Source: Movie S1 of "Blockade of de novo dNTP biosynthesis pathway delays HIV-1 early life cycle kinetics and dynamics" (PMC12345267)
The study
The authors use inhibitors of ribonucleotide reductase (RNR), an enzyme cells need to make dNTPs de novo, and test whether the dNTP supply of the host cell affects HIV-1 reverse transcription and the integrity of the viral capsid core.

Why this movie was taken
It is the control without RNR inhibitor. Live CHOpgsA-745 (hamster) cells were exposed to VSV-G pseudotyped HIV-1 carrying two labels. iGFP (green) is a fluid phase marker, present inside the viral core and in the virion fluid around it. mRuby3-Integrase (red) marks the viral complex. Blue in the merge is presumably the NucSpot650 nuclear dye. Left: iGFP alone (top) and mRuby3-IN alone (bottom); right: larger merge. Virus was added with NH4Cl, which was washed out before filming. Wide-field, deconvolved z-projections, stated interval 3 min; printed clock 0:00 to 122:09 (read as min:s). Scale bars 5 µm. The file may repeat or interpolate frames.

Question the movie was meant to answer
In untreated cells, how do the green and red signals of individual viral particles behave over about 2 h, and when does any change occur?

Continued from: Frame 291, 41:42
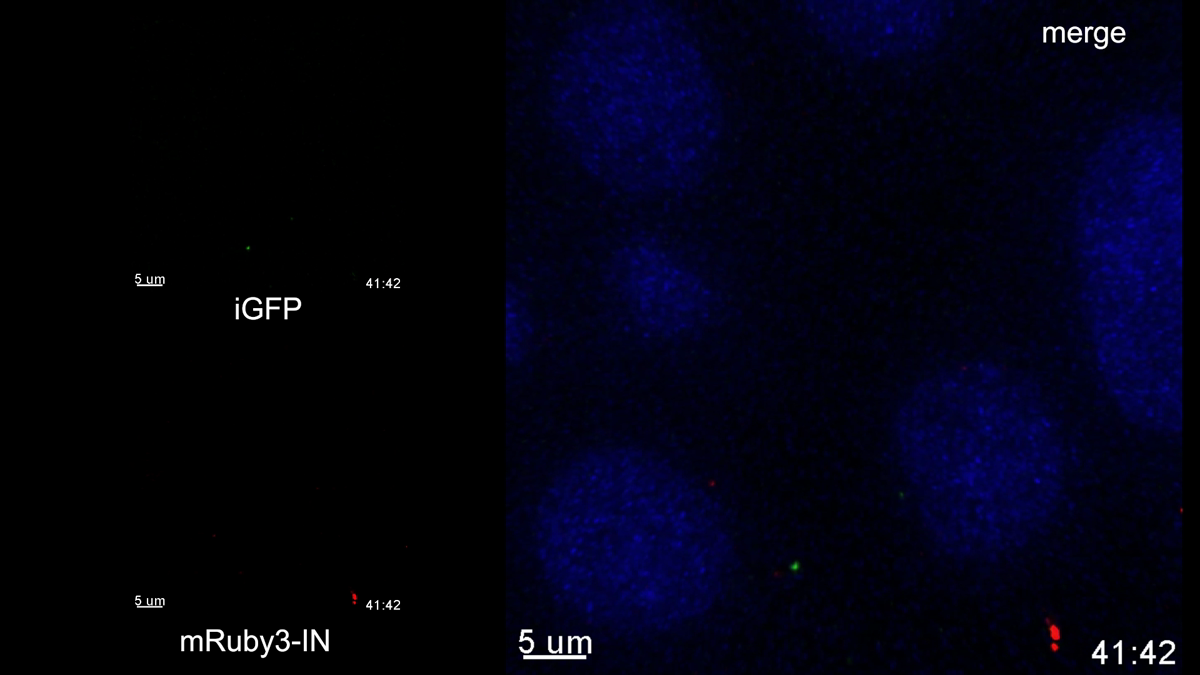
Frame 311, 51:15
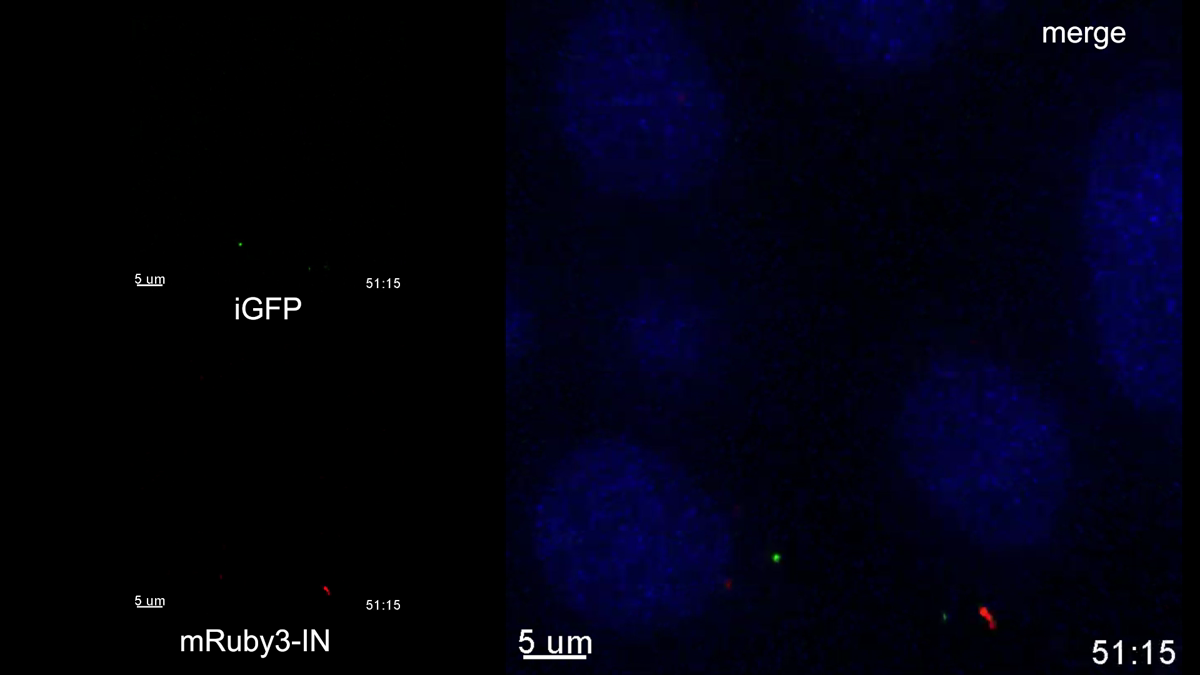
The complex pair below the lower-right nucleus still carries only a trace of iGFP at 51:15, about the same as at 41:42, while its mRuby3-IN stays strong. There is therefore no real recovery, and the large loss seen since about 35 min stands, as core opening in the iGFP-bearing complex would predict. The persisting trace means that emptying is not shown to be complete; partial release, another weak iGFP particle overlapping the pair, or gradual bleaching remain possible. The scene repeats until at least 43:58, and the following seven minutes are unseen.

The likely same pair is still elongated and lies about 5 µm away, which fits two complexes moving together, perhaps in one endosome. A faint iGFP-only particle about 3 µm from it may be the one lost from the nucleus's edge, or a newcomer.

The bright iGFP-only particle has moved only about 1.5 µm and stays bright, probably an unfused virion. mRuby3-IN spots now lie at the lower-left nucleus's edge and over the upper-left nucleus, but projection shows neither docking nor import. The small central nucleus fades, supporting a focus change.

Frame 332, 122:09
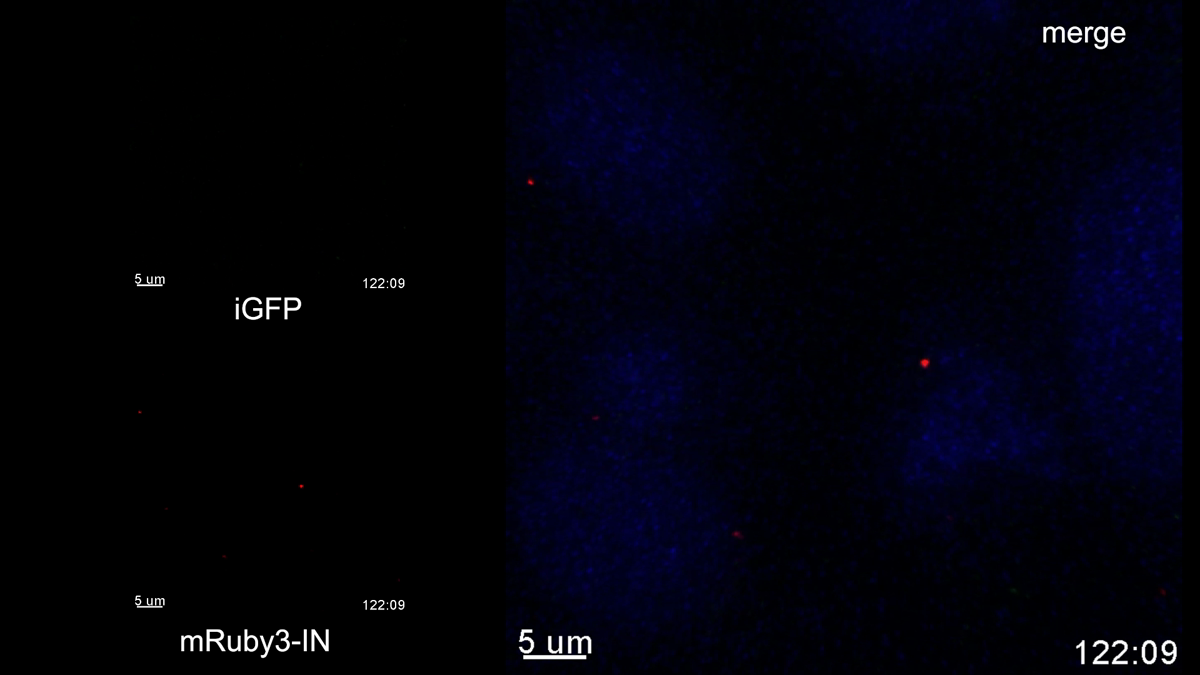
The mRuby3-IN complex followed to the end still carries weak iGFP in most late samples, so an irreversible emptying of its core is not shown. At 63:04 the pair's iGFP is barely detectable. At 74:53 weak iGFP lies mainly with one of the two complexes, and from 86:42 to 110:20 a single compact complex has a small coincident iGFP spot, clearest at 98:31. Other mRuby3-IN complexes show none, so this is unlikely to be mRuby3-IN leaking into the iGFP view. A partly emptied or resealed-looking core, focus, or a different complex could explain it: the pair reappears nearly 30 µm away at 74:53, and its replacement by one complex is unseen.

That complex overlies the lower-right nucleus at 98:31 and 110:20, shifting about 4 µm per sample, and is at its border by 122:09, with hardly any iGFP. Perinuclear confinement is possible, but neither docking nor import is shown. The border itself has changed: the rounded nucleus becomes smaller and angular by 122:09 while its neighbours keep their outlines, perhaps from mitotic entry, damage or defocus.

An iGFP-only particle, probably unfused, stays bright until 110:20, arguing against general bleaching; it was nearing the field's lower edge and may have left. Several mRuby3-IN complexes remain at 122:09 with almost no iGFP anywhere.

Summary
VSV-G carries HIV-1 into endosomes, where acidification after NH4Cl washout should trigger fusion. Fusion should release iGFP outside the core, and a later core breach should release the rest, while mRuby3-IN stays on the complex. At 0:00 one strongly double-labelled particle sat beside the lower-right nucleus. By 5:20 its likely match had lost roughly 70% of its iGFP but only about a quarter of its mRuby3-IN, and had two lobes, one nearly without iGFP. By 8:58 several iGFP-only particles had faded too, consistent with early fusion. From 11:15 to 34:53 the weaker iGFP fluctuated but persisted; the 17:37 dip affected both labels, and mRuby3-IN nearly doubled when iGFP rose at 26:15, so these changes do not date core opening. From about 29:25 the object looked like two complexes, only one clearly holding iGFP. At 35:20 that iGFP fell to about a third, and by 38:31–51:15 only a trace remained with strong mRuby3-IN. Weak iGFP was again seen on the followed complex from 74:53 to 110:20. At 122:09 several mRuby3-IN complexes remained with almost no iGFP. Complexes moved several micrometres per sample, fitting cytoplasmic transport. Reverse transcription itself was not visible.

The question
The movie answers this partly. The best double-labelled candidate loses iGFP in what looks like two stages while mRuby3-IN persists: a large drop by 5:20 (0:00 against 5:20), fitting fusion, then a fall to a trace at about 35–41 min (32:09 against 41:42), fitting core opening. In other work, fusion releases most GFP and loss of core integrity releases the core-trapped remainder (PMC5977268). The second stage is less certain: weak iGFP on the followed complex at 86:42–110:20 shows either that the trace never emptied or that a different complex was followed. Paths between samples are unseen, the pair reappears nearly 30 µm away at 74:53, and late samples are about 12 minutes apart. In the hydroxyurea movie of the same study, the plotted particle also loses most iGFP within about 15 min, but then keeps a fluctuating weaker signal with steady mRuby3-IN to 120 min. One particle per condition cannot establish a dNTP effect.

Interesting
1. Two mRuby3-IN complexes probably travelled together from 29:25 to about 63:04 with unequal iGFP (clear at 30:20). They could share an endosome, which would mean at least one had not reached the cytosol. Moderate confidence in a pair, low in a shared endosome. Test with an endosomal marker, a fusion reporter and faster imaging.

2. An iGFP-only particle probably stayed bright until 110:20. It could be an unfused virion, which would mean that fusion after washout is incomplete, or a particle lacking a normal core. Moderate confidence that it kept its iGFP, low on the cause. Test with a pH-sensitive envelope label, a capsid stain and a fusion-blocked control.

3. The complex followed late, still weakly iGFP-positive at 98:31 and 110:20, stayed over or beside the lower-right nucleus until 122:09, shifting about 4 µm per 12-minute sample. It may be confined near the nuclear envelope with a core that is not fully emptied. Low confidence, given sparse sampling, z-projection, uncertain identity, and a nucleus that becomes smaller and angular by 122:09. Test with 3D tracking, a nuclear-pore label, and capsid mutants or microtubule inhibitors.

